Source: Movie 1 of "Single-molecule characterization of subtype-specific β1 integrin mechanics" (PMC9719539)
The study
The authors place human foreskin fibroblasts (BJ-5ta line) on passivated glass carrying integrin ligands on short DNA tethers that rupture above a set tension. They compare an RGD peptide, bound by RGD-binding integrins, with an LDVP peptide, bound by integrin α4β1.

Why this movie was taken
It belongs to the basic description of how cells behave after landing on tethers of the highest tension tolerance (54 pN). The text cites it for both the RGD and LDVP surfaces; the frames do not say which one is shown here. No drug treatment is mentioned. The same field appears twice. Left, apparently differential interference contrast (DIC), showing the cell body and outline. Right, apparently reflection interference contrast microscopy (RICM), where dark regions mark membrane in close contact with the glass. There is no fluorescent marker. The printed clock, read as min:s, runs from 00:00 to 50:40, about 20 s per frame if evenly spaced. Scale bar 10 µm.

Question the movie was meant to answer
How do the cell's outline and its contact with the surface behave over time after landing?

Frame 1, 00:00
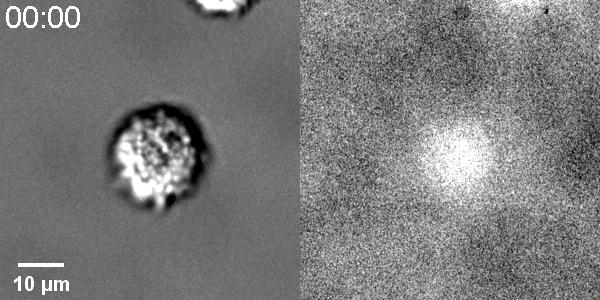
A suspended fibroblast stays round because its contractile actomyosin cortex pulls the membrane taut, and it flattens only when integrins grip something outside. On this passivated glass, the grip should come mainly from integrins binding RGD or LDVP peptides, each held by a DNA tether that ruptures above about 54 pN. In fibroblasts generally, bound integrins recruit talin and kindlin, link to actin and signal through kinases and Rac to drive Arp2/3-dependent protrusion at the edge, while myosin II pulls inward on the new adhesions. The tether caps the force any one bond can carry, so the movie tests whether bonds under that ceiling can support attachment and spreading, and whether that contact lasts.

At the start this cell has not yet engaged the surface. It is a near-sphere about 20 µm across, with a rough, knobbly surface that probably reflects membrane stored in folds and small blebs, a reserve for later spreading. No lamella surrounds it. Beneath it, RICM shows only a diffuse bright glow and no dark patch, so the membrane has no resolvable close contact with the glass; the cell is probably still settling, or held by too few bonds to draw its membrane down. A second rounded cell lies at the edge of the field.

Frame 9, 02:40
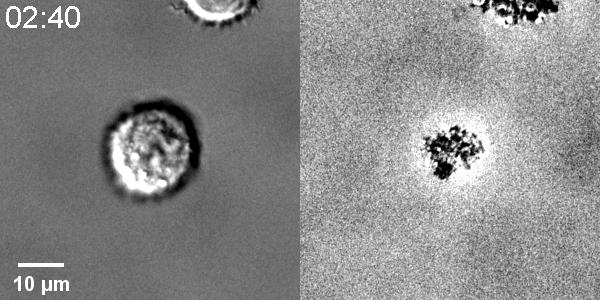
The fibroblast has made its first attachments and is now pulling or settling its underside onto the ligand surface, without yet spreading outward. By 00:20 a few dark points show the membrane touching down, probably at the tips of folds or blebs. These enlarge, new ones appear between them, and by 02:40 they have largely merged into an irregular patch about 12 µm across, still broken by gaps where membrane stands off the glass. This patchy filling-in fits zippering: each bound site holds nearby membrane close enough for more integrins to find ligand. RICM shows closeness, not bonds, so settling under the cell's weight may also contribute.

The cell body stays round and about 20 µm wide, with a smoother rim, so contact is growing beneath it rather than by a lamella advancing. The knobbly membrane may be flattening as the cortex relaxes, though a focus shift could also smooth it. The neighbour is ahead, with broader contact and short projections around its edge.

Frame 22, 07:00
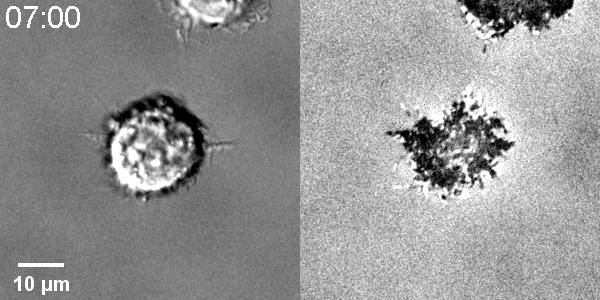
The fibroblast has moved from passive-looking settling to active spreading, probing the ligand surface with thin, filopodium-like protrusions while its contact expands behind them. Until about 04:00 the patch mainly widens and fills in; by 04:20 thin spikes appear at its rim, and by 05:40 two long ones reach out on opposite sides. Their outer segments are dark in RICM but their bases bright, so they touch the glass ahead of the main patch while arching over it nearer the cell. Bundled actin probably pushes them out, carrying integrins that sample for ligand; in other cells active integrins gather at filopodium tips (PMC8456781).

By 07:00 contact spans roughly 25 by 20 µm at its ragged limits, about as wide as the still-rounded body, and has advanced to a point at one protrusion. Weight alone would hardly give such a jagged edge, so actin-driven protrusion with new binding is likelier. The centre is paler than much of the rim and still has open gaps, so contact is filling in there more slowly. The neighbour, still ahead, has a thin, fringed margin.

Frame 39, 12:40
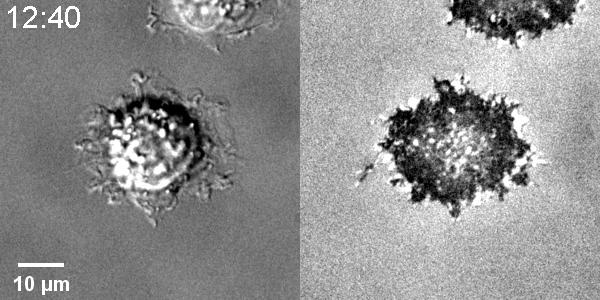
The fibroblast now spreads all the way round, turning exploratory spikes into a continuous ring of adhesion. The two long spikes at 07:00 shorten or disappear within about a minute, so they were transient probes. Until about 09:00 contact mainly fills in, closing gaps and notches; it then expands outward, reaching about 30 µm across by 12:40.

From about 09:00 to 10:00 a thin, ruffled fringe grows around the still-rounded, roughly 20 µm body. Arp2/3-driven actin probably pushes this margin out, with stored membrane supplying area. Bright patches just outside the dark contact suggest the fringe first stands off the glass, then anchors as integrins bind. Curled segments may be parts that failed to anchor and folded up.

Under the body the trend then reverses. Close contact fills most of the central area by about 08:40, about three quarters of it, but covers only a little over half by 12:40, as pale speckles multiply there while the rim stays dark. Central membrane that had touched down is therefore lifting again in pockets, and the closest contact shifts toward the advancing margin. Trapped fluid, retained folds or bonds released near the centre could explain this. Tethered ligands are evidently sufficient for spreading so far.

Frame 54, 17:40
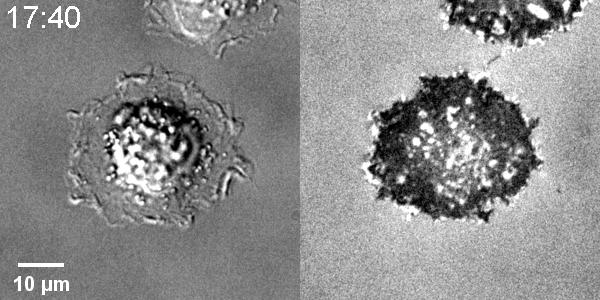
The fibroblast has built a true lamella, a thin, flat sheet about 40 µm across that surrounds the still-domed, roughly 20 µm body. The long axis of the contact nearly levels off at about 36 to 37 µm after 15:40, but the short axis and the notches keep filling. Contact area therefore climbs steadily through the whole interval, from about 560 to 845 µm², as the outline becomes rounder and anchoring catches up with protrusion. Brief spikes still appear, notably around 13:20, and a pointed corner at 14:20 is soon absorbed into the smoother margin.

Ridges along the edge keep changing shape, as expected of ruffles: actin lifts or folds the margin where it isn't held, probably as retrograde flow and myosin pull it back. Behind them, the broad dark RICM zone persists toward the rim, so bonds under the tether limit appear to be holding there, or being replaced fast enough.

Under the cell body, by contrast, close contact keeps receding, from over half of the central area to about a third. The pale spots become larger and more scattered, some staying in place for minutes. They are probably fluid pockets sealed in by surrounding adhesion and possibly merging; membrane invaginations are an alternative. The neighbour has even larger ones.

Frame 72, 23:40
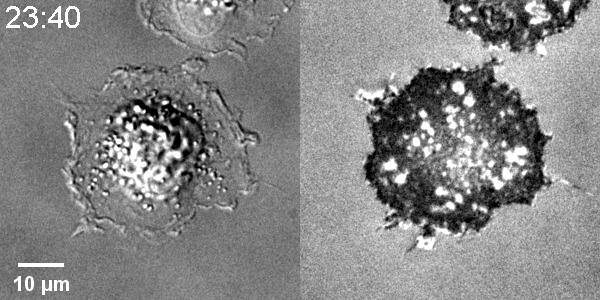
The fibroblast keeps enlarging its adhesion, now a little more slowly and by locally patchy extension, with much of the protrusion at its margin folding back or retracting. The contact zone grows from about 36 by 31 µm to 40 by 35 µm, a gain of roughly 30% in area, and stays dark just behind the edge, so adhesion on the tethers still holds there. Long filopodia appear in turn on different sides, some touching the glass along their length, and most are gone within a minute or two.

Lifted flaps form on the sides away from the neighbour, one from about 20:00 to 20:40 and another at 21:40, and close contact then fills much of their footprint. This supports the earlier idea that sheets extend first and anchor afterward. The lamella also approaches the neighbour's margin, but their contact zones remain separate.

Pale spots enlarge and cluster around the central dome, with several pairs apparently merging, and close contact under the dome shrinks further. Round bodies also multiply in the inner lamella near some of the spots; these may be vesicles, or the same membrane pockets bulging inward as trapped fluid collects.

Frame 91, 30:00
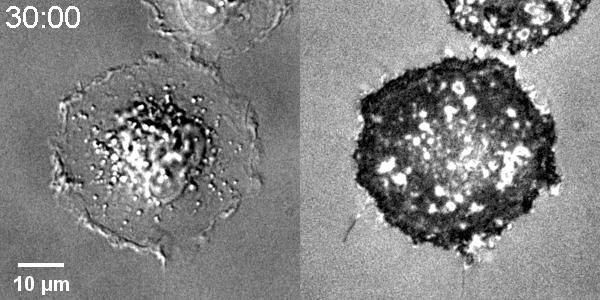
The fibroblast spreads on steadily and its domed body flattens, so adhesion on the tethers now supports reshaping of the whole cell. Close contact grows from about 40 by 35 µm to 44 by 41 µm, at much the same pace as in the previous interval, while notches fill and the outline becomes rounder. Ruffles and short-lived filopodia persist, while a dense dark rim suggests the newest margin adheres most closely. The neighbour's contact zone remains separate, with a gap of about 2 µm.

Round bodies disperse from the dome into the lamella, and a smooth curved outline, probably the nucleus, becomes clearer. These bodies are probably vesicles or other organelles carried outward along microtubules or by flattening cytoplasm. Because most RICM spots stay put meanwhile, my earlier idea that the bodies are those pockets now looks weak.

Several pale spots gain dark centres, and one side cluster merges into a perforated patch. In RICM, this can mean the pocket's roof has risen past the first bright interference order, so the membrane is probably doming upward rather than re-adhering there.

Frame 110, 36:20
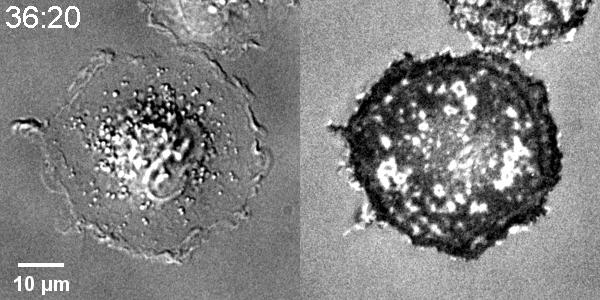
The fibroblast keeps spreading, but more slowly: close contact widens from about 44 by 41 µm to 47 by 45 µm, as Arp2/3-driven protrusion probably outpaces retrograde flow and contraction by less than before. By 33:20 long filopodia reach out on several sides, and some last two minutes or more, longer than most earlier probes. One widens at its base by about 35:00, then by 36:20 becomes a thick, folded projection whose outer part leaves little contact in RICM, so it has probably lifted and begun retracting. The contact margin still points toward it, suggesting part of its base anchored.

The cell also reaches its neighbour. Their ruffled lamella margins already cross or touch by about 32:20 while their contact zones stay 1 to 2 µm apart. From about 35:20 the two close-contact zones meet at points, with lifted membrane still between them elsewhere.

Dark and paler bands now run parallel to much of the edge. They may mark alternating adhesion or actin arcs, though thin-lamella interference could contribute. Round bodies disperse further as the dome flattens. Large pale pockets stay fixed, while another side cluster develops dark centres, again consistent with doming. Adhesion around the margin shows no sign of collapse.

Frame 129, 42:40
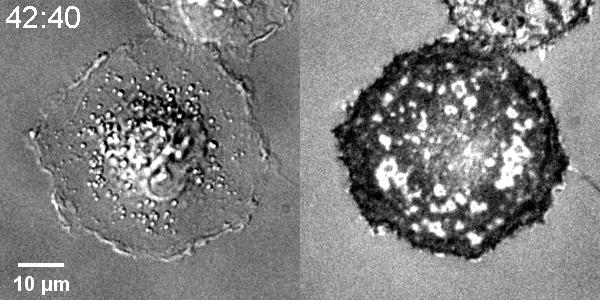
The fibroblast is still spreading, now mostly by adding new strips of adhesion in selected sectors. Close contact grows from about 47 by 45 µm to 50 by 47 µm. The folded projection shrinks to a stub by 37:20, but contact fills in around its base by about 39:20 and leaves a lasting corner, so the tip failed while the base anchored.

Along that side, sheet-like contact advances a few micrometres, and at 39:20 a dark line remains near the former margin. Some of the bands noted earlier are therefore probably old edges overtaken by new lamella, perhaps retaining denser adhesion or actin; by 42:40 they blend together.

The neighbours' contact zones, first touching at points, come to abut along a longer front as lifted membrane between them, still seen at 39:20, settles, with no visible recoil yet. RICM cannot show whether junctions form. The neighbour's margin stays put, but close contact beneath its body is thinning, from about 90% of the visible area at 08:00 to about half now, as pale pockets spread. Brief filopodia persist, including a long one touching the glass opposite the new corner. This cell's large pockets stay fixed while small new ones appear nearer the margin; its central contact, already sparse, changes little.

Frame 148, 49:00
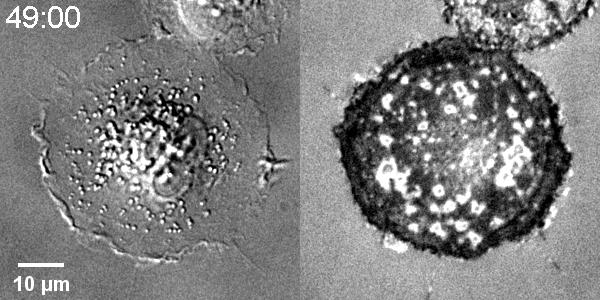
The fibroblast is nearing a spreading plateau: protrusion continues around its margin, but little of it becomes lasting new contact. The contact zone's overall size barely changes, at about 51 by 48 µm. The main gain is on the side away from the neighbour, where a straight, notched edge fills into a rounder one, mostly by about 47:00. A dark line runs inside that edge from 43:40, and several parallel bands remain at 49:00, supporting the idea of former margins overtaken by new lamella, though actin arcs could look similar.

Elsewhere, protrusions turn over: a lifted flap at 47:00 disappears within a minute, and a loop at 48:00 is followed by a crumpled fold there at 49:00, with little matching contact. Retrograde flow and membrane tension probably now balance actin assembly.

The contact zones still abut the neighbour's without recoil. Large pockets stay fixed, and the cell remains round and unpolarised, without the contact zone shrinking as expected if tether rupture were outpacing rebinding.

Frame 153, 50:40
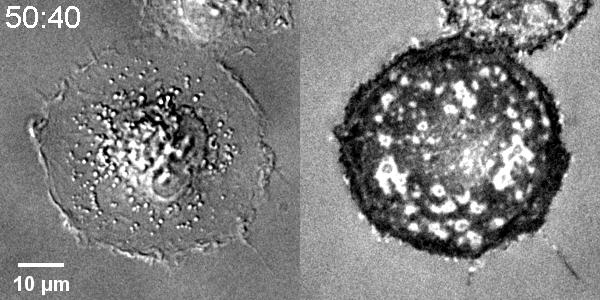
The fibroblast holds its spreading plateau to the end of the movie: actin keeps pushing out membrane, but almost none becomes lasting new contact. The contact zone stays at about 51 by 48 µm, while the crumpled fold at 49:00 flattens back into the margin by about 49:40, and ruffles elsewhere keep changing shape. One filopodium, on the side away from the neighbour, lasts through the interval. Its outer segment becomes distinctly dark in RICM by 50:40 while its base is fainter, so it probably touches down distally and arches over the glass nearer the cell, like the early probes.

Paler lines now separate parallel dark bands along more of the rim without a matching edge advance. Actin arcs or small height changes may therefore contribute alongside former margins. The large pockets stay fixed and the neighbours still abut. Over 50 minutes, the tethers supported broad, round spreading with a lasting dark rim and no polarisation. Close contact under the body did not last equally: it covers only about a fifth of the central area, against about three quarters at 08:40, and the neighbour's has thinned too. RICM cannot show whether rupture, unbinding or trapped fluid lifted that membrane.

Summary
A suspended fibroblast stays round under cortical tension. It flattens when integrins bind tethered ligand and probably couple it to actin, which pushes the edge out while retrograde flow and myosin pull back.

At 00:00 this cell was a knobbly sphere about 20 µm across, with no resolvable close contact. By 02:40 scattered touchdown points had merged into a patch about 12 µm wide. From about 04:20 filopodium-like spikes probed the surface, and by 12:40 contact was about 30 µm across beneath a ruffled fringe. A lamella surrounded the domed body by 17:40. Contact area then kept growing without a pause, at roughly 40 to 60 µm² per minute until about 30:00 (40 by 35 µm at 23:40, 44 by 41 µm at 30:00), while the dome flattened. Growth slowed to about 34 µm² per minute by 36:20 and 22 by 42:40 (50 by 47 µm), then to under 10, ending at about 51 by 48 µm. Membrane often extended while lifted, then either anchored or folded back. The dark outer zone never collapsed and the cell stayed unpolarised, but under the body close contact first filled in, then mostly lifted away.

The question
After landing, the cell's outline changes from a sphere to a broad, nearly round sheet. Its contact grows from scattered points into a wide zone that persists through 50:40. Early contact expands beneath the round body (02:40); later the edge advances by protrusion and anchoring (12:40, 23:40), then slows progressively toward a plateau (30:00 to 50:40). Spikes, flaps and ruffles turn over while contact just behind them holds. Contact becomes uneven inside that zone: close contact covers about three quarters of the central area at 08:40 but only about a quarter at 23:40 and a fifth at the end, so the closest adhesion moves outward with the margin.

The movie answers this clearly for one cell, with a partial view of a neighbour. It does not identify the ligand, compare RGD with LDVP, or report force or tether rupture, so it cannot show why spreading slows or why the centre lifts. In other fibroblasts, continuous early spreading likewise gives way to a late phase mixing protrusion, ruffling, filopodia and quiet edges (PMC2581916).

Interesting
Central close contact is made, then lost, while the rim stays dark (08:40 to 23:40). The loss is visible in both cells, and the neighbour's continues to the end; confidence in the height change is moderate to high. Pockets enlarge and merge, then stay largely fixed, several gaining dark centres (23:40, 42:40). They may be fluid-filled domes sealed by surrounding adhesion, or places where bonds ruptured and could not reform; both are guesses. Multi-wavelength RICM, a fluid-phase dye and osmotic shifts could test trapped fluid, and tether-rupture imaging could show whether ligand is spent there.

Dark bands run parallel to the rim late on (50:40). Some probably mark former margins, because a line remained after an advance at 39:20. Actin arcs or height differences could also contribute, so confidence is moderate to low. Imaging actin and paxillin with RICM, with and without myosin inhibition, could separate these.

The neighbours' lamellae meet by about 32:20, and their contact zones touch from about 35:20 and abut along a longer front by 42:40, without visible recoil through 50:40. This could mean weak contact inhibition, or early junctions, in unpolarised cells. Confidence is low: it is one pair, watched briefly. Longer movies with cadherin labelling or blocking would help.

